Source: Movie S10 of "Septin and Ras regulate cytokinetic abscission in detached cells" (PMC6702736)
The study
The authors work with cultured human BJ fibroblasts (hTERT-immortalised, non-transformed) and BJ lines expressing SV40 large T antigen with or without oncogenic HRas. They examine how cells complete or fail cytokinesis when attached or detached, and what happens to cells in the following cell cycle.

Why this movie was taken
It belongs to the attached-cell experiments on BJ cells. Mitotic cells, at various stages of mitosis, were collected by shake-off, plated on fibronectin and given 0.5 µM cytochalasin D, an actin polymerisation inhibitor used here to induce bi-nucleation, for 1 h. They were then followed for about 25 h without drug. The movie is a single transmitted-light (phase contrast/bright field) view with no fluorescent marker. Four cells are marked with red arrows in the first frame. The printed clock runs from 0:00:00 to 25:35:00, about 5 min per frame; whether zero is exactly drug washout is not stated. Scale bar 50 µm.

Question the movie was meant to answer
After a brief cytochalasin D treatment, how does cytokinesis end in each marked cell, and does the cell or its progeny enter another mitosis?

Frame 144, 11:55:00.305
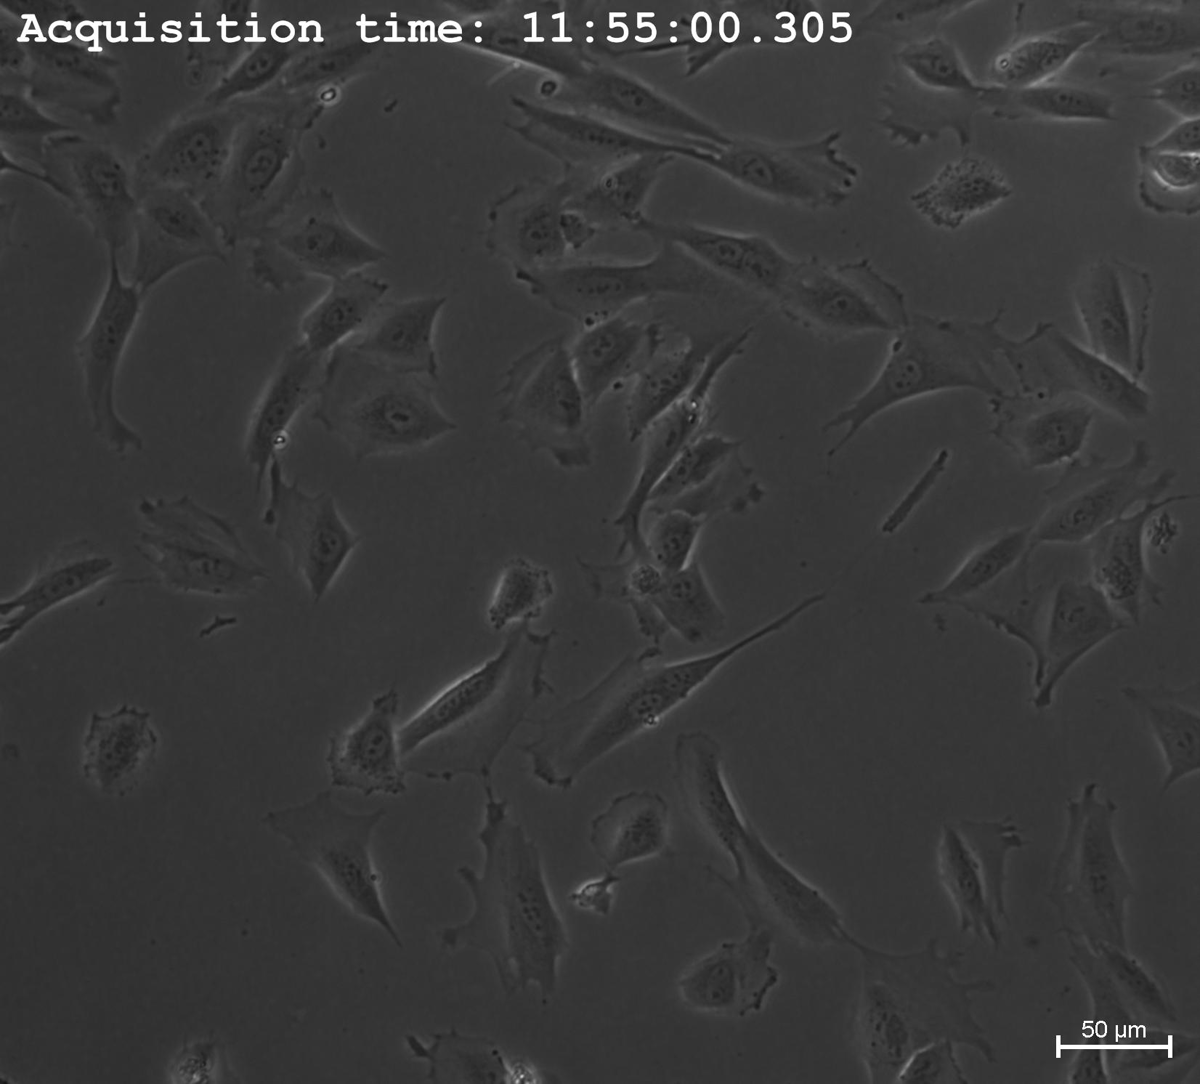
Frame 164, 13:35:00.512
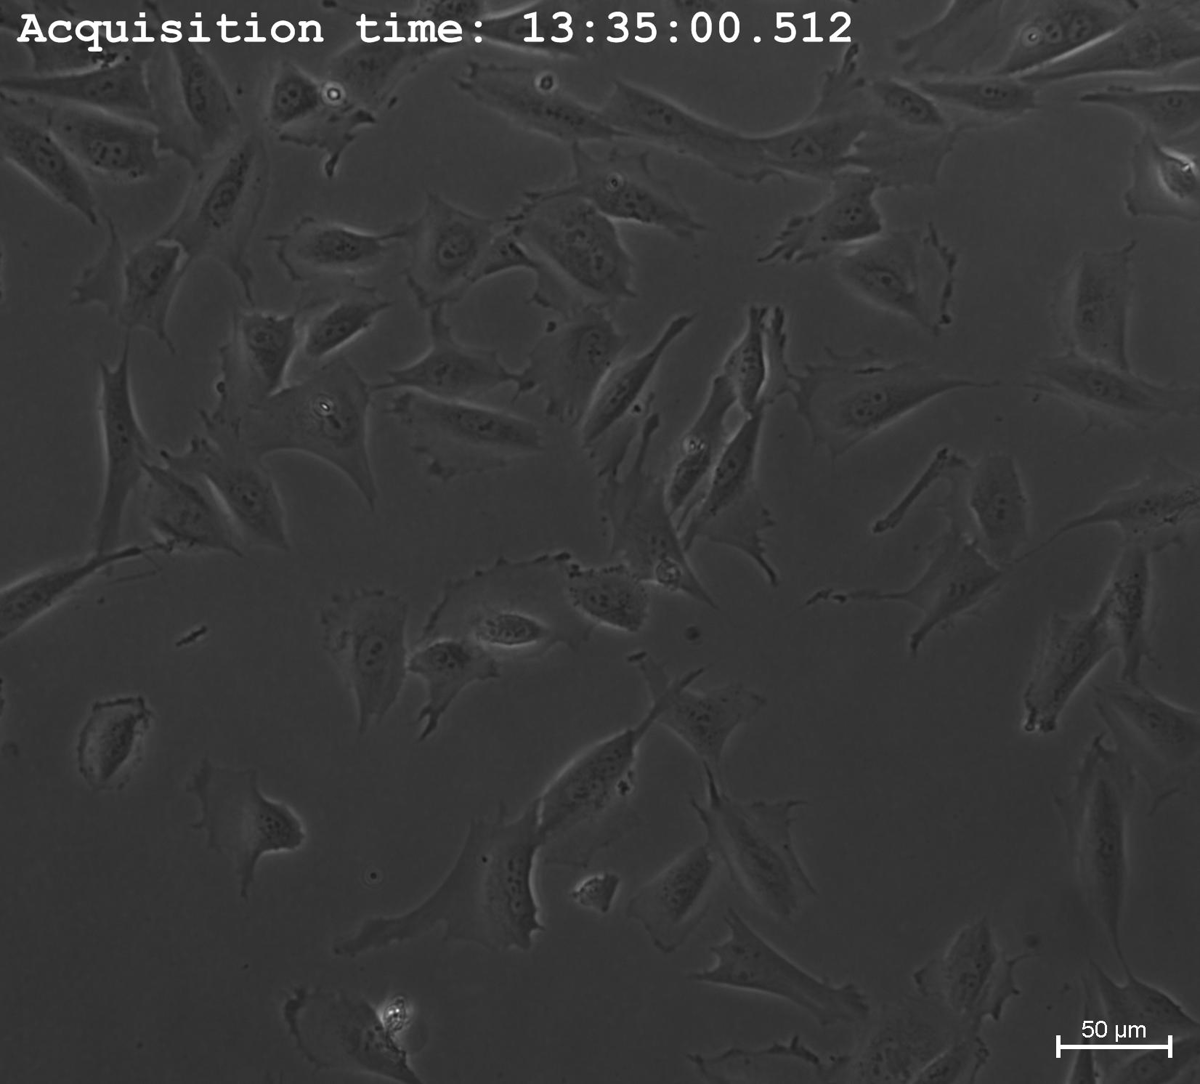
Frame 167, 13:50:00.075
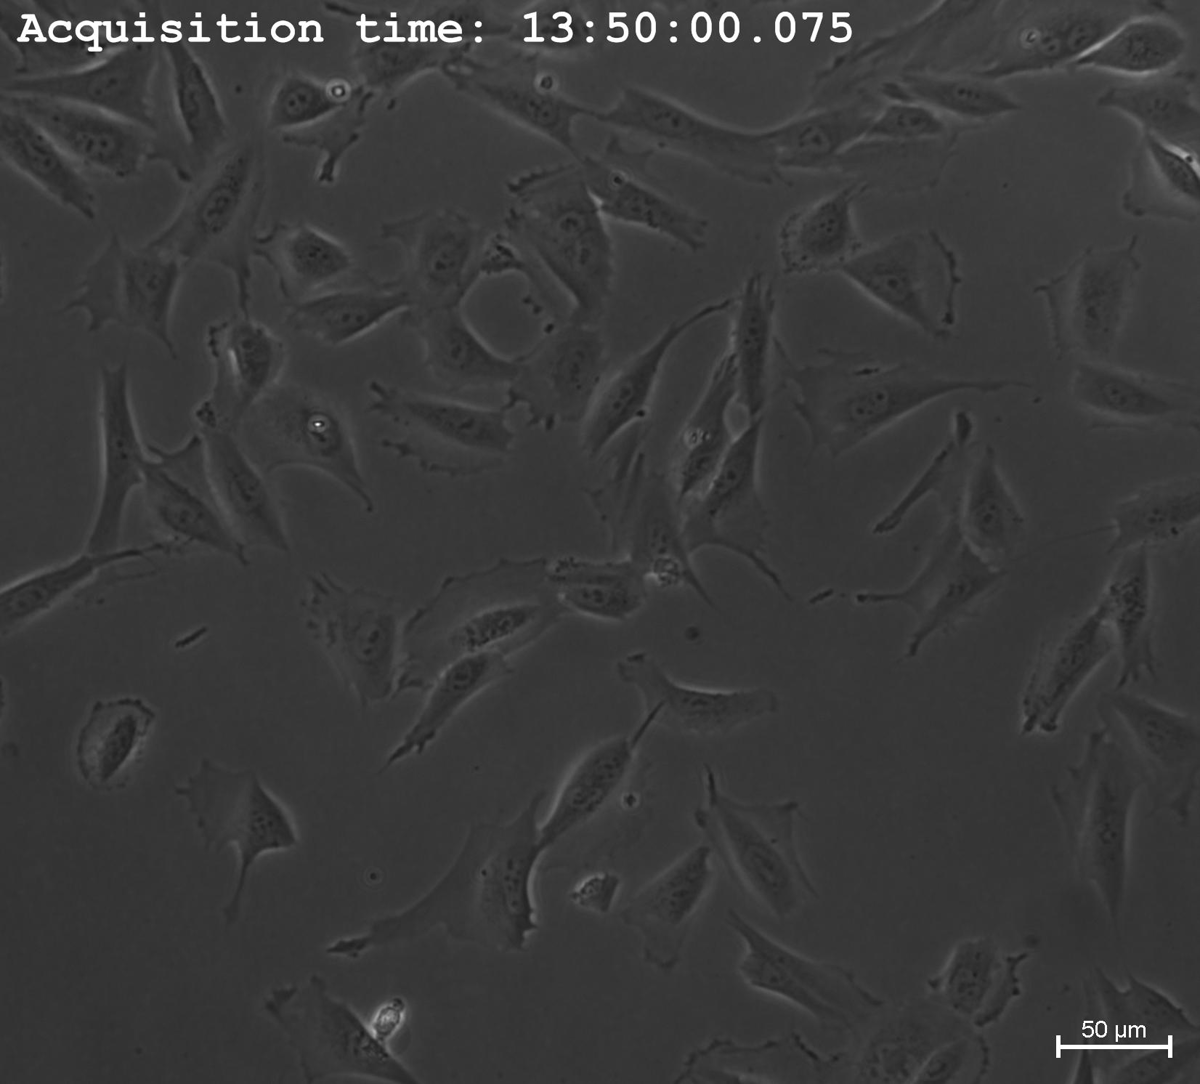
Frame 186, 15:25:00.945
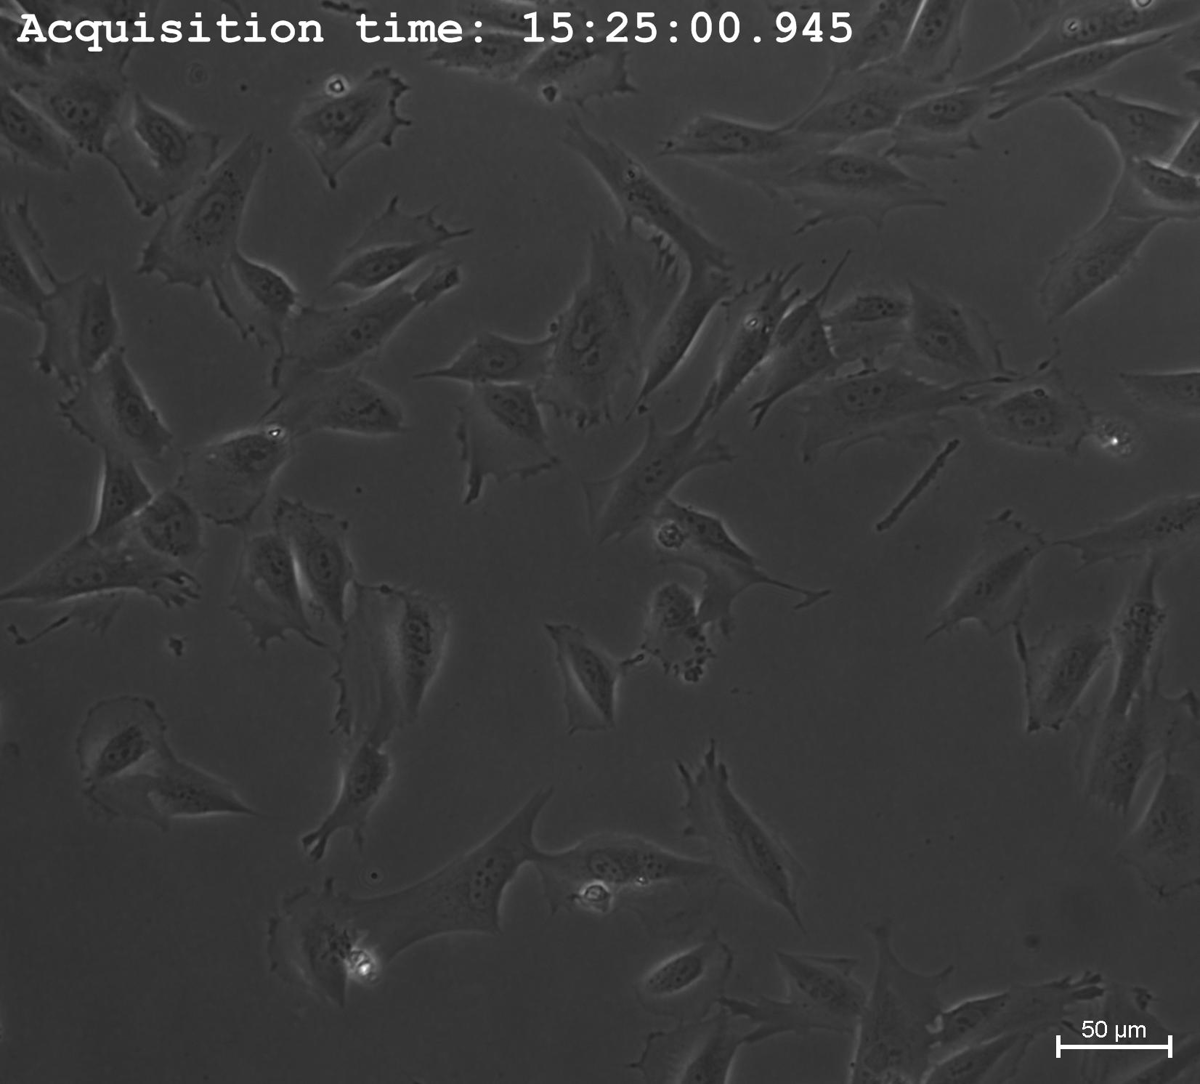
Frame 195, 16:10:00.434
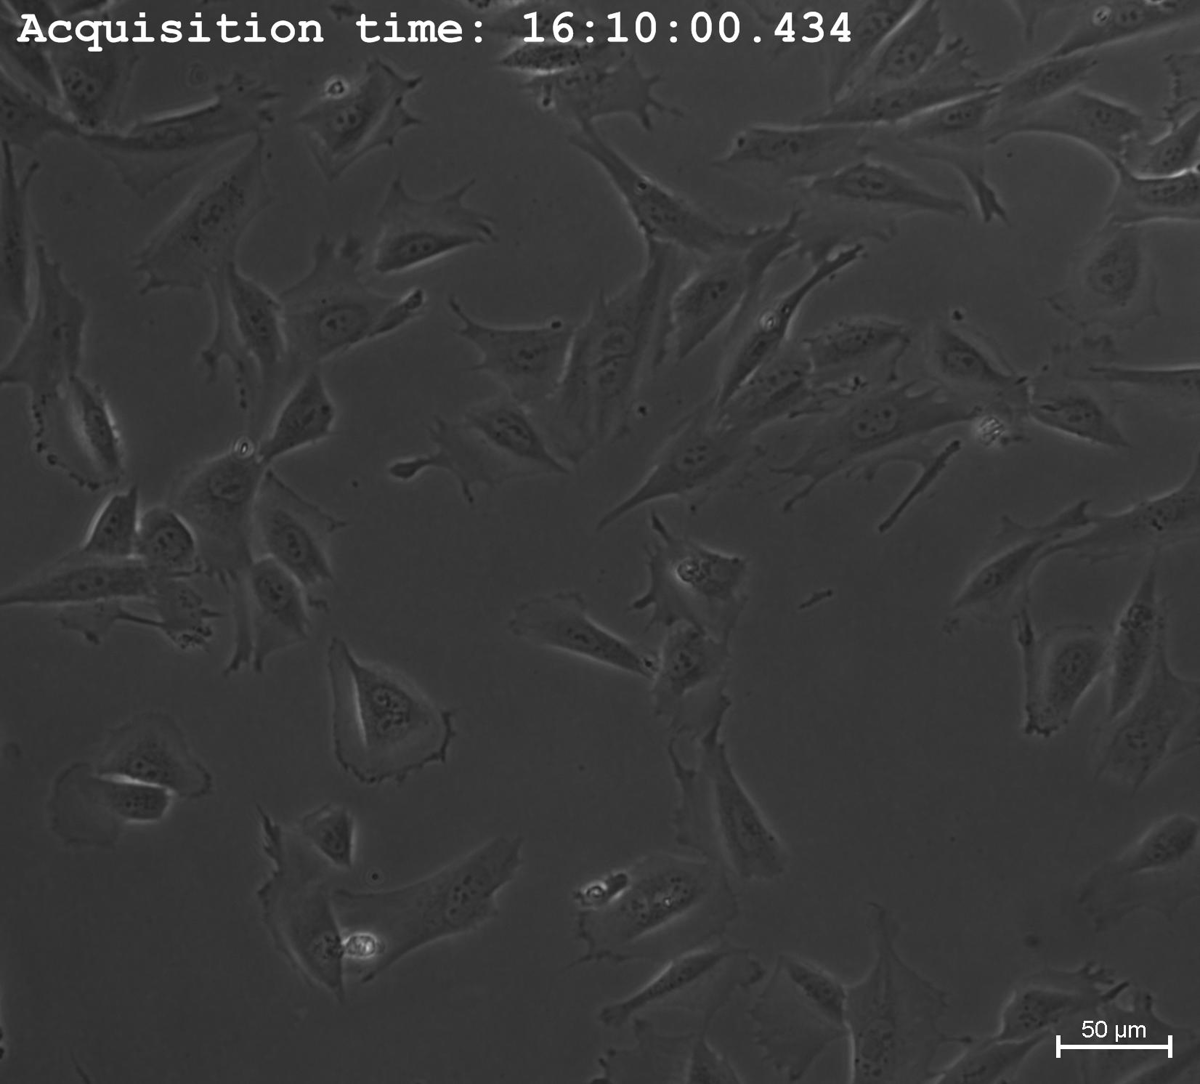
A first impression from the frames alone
A severed rod of cytoplasm keeps its shape and place on the substrate for many hours. The frames show a straight, dark rod about 45 µm long left where the binucleate cell's rear tip had been anchored, after the tail thinned around 11:15. It is recognisable at nearly the same site and angle through about 20:25, while other cells touch and cross it. Known: migrating fibroblasts can tear off trailing cytoplasm, and the remnants usually round up, retract or are taken up. Inference: the persistence means adhesions, and perhaps a stabilised stress-fibre or microtubule bundle, outlast connection to a nucleus, either as a sealed anucleate cytoplast or as a fixed adhesive skeleton. The notes describe its formation and a knob explained by a neighbour, but not its long survival.

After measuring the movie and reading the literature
Torn-off cell tail persists and changes shape
In one movie, one strip of cytoplasm without a visible nucleus, torn from the tail of a two-nucleus fibroblast, stayed stuck in place for about eight and a half hours while its ends kept changing, and then shifted position, which fits a small living cell fragment although no test of life was made.

What could not be tested comes first: one transmitted-light channel shows neither a sealed membrane nor viability, actin or adhesions, and no contrast-matched inert control was run.

The rod itself is real, one rod in one movie. The marked right-hand BJ cell shows two nuclei and crawls down and left while its tail tip stays anchored. The tail narrows at a neck, thins to a thread, and breaks or nearly breaks by about 11:40-11:55. A straight phase-dark strip 44-51 µm long and 2-3 µm wide remains, with no visible nucleus. It holds site and angle until about 20:25, its lower end moving at most 4 µm, part of it stage drift. No rod lay there before the tail, and the parent's tail tip had left by frame 166, although a very faint fibre may have lasted almost that long.

'Keeps its shape and place' is only half of the story. The lower end jumps along the old thread at frame 148 with no cell touching it, and the upper end lengthens by about 8 µm around frames 166-172 beside a neighbour. Its ends fluctuate about four times as much as a debris speck, though the rod is darker, which inflates that ratio. Later it elongates, lets go at frame 255 and settles 25-30 µm away. It then seems to contract into a ruffling blob and stretch out again to the last frame. That final stretch is only probable: frames 273-284 are crowded, and the dark area halves and then doubles, which speaks against a single object.

Two smaller fragments in the field, picked by eye, also move or change shape, so 3 of 3 followed did. One, shed by another cell, crawls a net 14 µm and turns for 4.4 h beside a motionless smudge. The other has an uncertain parent. In S11 the one binucleate tail was retracted whole; the other three movies opened are too short. A link to binucleation or to the drug cannot be judged.

The best reading, about 75%, is an active adherent cytoplast made by tail rupture. An inert residue moved by neighbours is the main rival. The first reader is supported on adhesion outlasting the link to the nucleus; a stabilised bundle is untested.

The source legend and Fig. 6 concern nuclear number and mitosis, not the fragment. Enucleated fibroblasts are known to keep F-actin and mechanics, so this is a spontaneous example of a known ability, of modest interest.

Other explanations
1. Inert adhesive residue (dead fragment or membrane-matrix track), moved later by neighbours. For: about 8.5 h at one site and angle; movement mostly during contact. Against: the end jump at frame 148 happens with no cell touching, and fragment 3 moves and turns alone. About 15%.

2. Still tethered to the parent. For: thread to about frame 141, very faint fibre perhaps to 162-168. Against: the tail tip has left by frame 166 and the rod persists for hours more. About 3%.

3. Replaced by, or fused with, a neighbour's process. Frames 141-246: under 5%, since the ends are traceable when neighbours withdraw (186-195). Frames 273-308: about 35-40%, because it contracts against a cell and a larger rod then reappears.

4. Drift, codec or focus artefact: not the cause of the rod. Local drift is a few pixels and the kymograph is continuous.

5. Specific to binucleation or cytochalasin D: cannot tell. Another cell in the dish also shed a fragment, but its nuclear number was not established; the S11 binucleate tail was not severed (0 of 1); no untreated long movie exists.

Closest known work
Nearest paper opened: PMC7500557 (passages). REF52 fibroblasts and HT1080 cells enucleated with cytochalasin D plus centrifugation; the cytoplasts re-adhere, keep F-actin structure and mechanics 3-5 h later, and the paper cites work that enucleated cells polarise and migrate in 1D and 2D. Same: adherent fibroblast cytoplasm works without a nucleus. Different: artificial, whole-cell-sized, not followed by time-lapse. Left as new: one spontaneous tail-rupture fragment followed for 8.5 h or more.

Abstract openings only: PMC12341899 (enucleated unicellular organisms move); PMC4552846 (needle-cut Dictyostelium and leukocyte fragments bleb); PMC10881163 (fibroblasts retract a narrow trailing edge abruptly).

From memory, unchecked: Albrecht-Buehler 1980 on autonomous movement of cytoplasmic fragments of human fibroblasts, probably the closest precedent, and Graham 2018. Neither could be opened (ids were guessed).

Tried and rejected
Per-frame thresholding fails when neighbours touch the rod or the frame is dark (length dips at 136, 154, 160, 166, 169, 205-217, 229 and late frames), so ends were read from the kymograph and images. Whole-field phase correlation (about 23 px drift) disagrees with local specks, probably because it follows moving cells; not used. Late fits at frames 296-304 shrink beside an adjacent cell and are not taken as shortening. A branched strip in S1 frame 1 joins the spreading daughter, so it was not counted. The idea that shedding may be common was dropped: there was no denominator. Several searches returned irrelevant papers, so absence in print is not established.

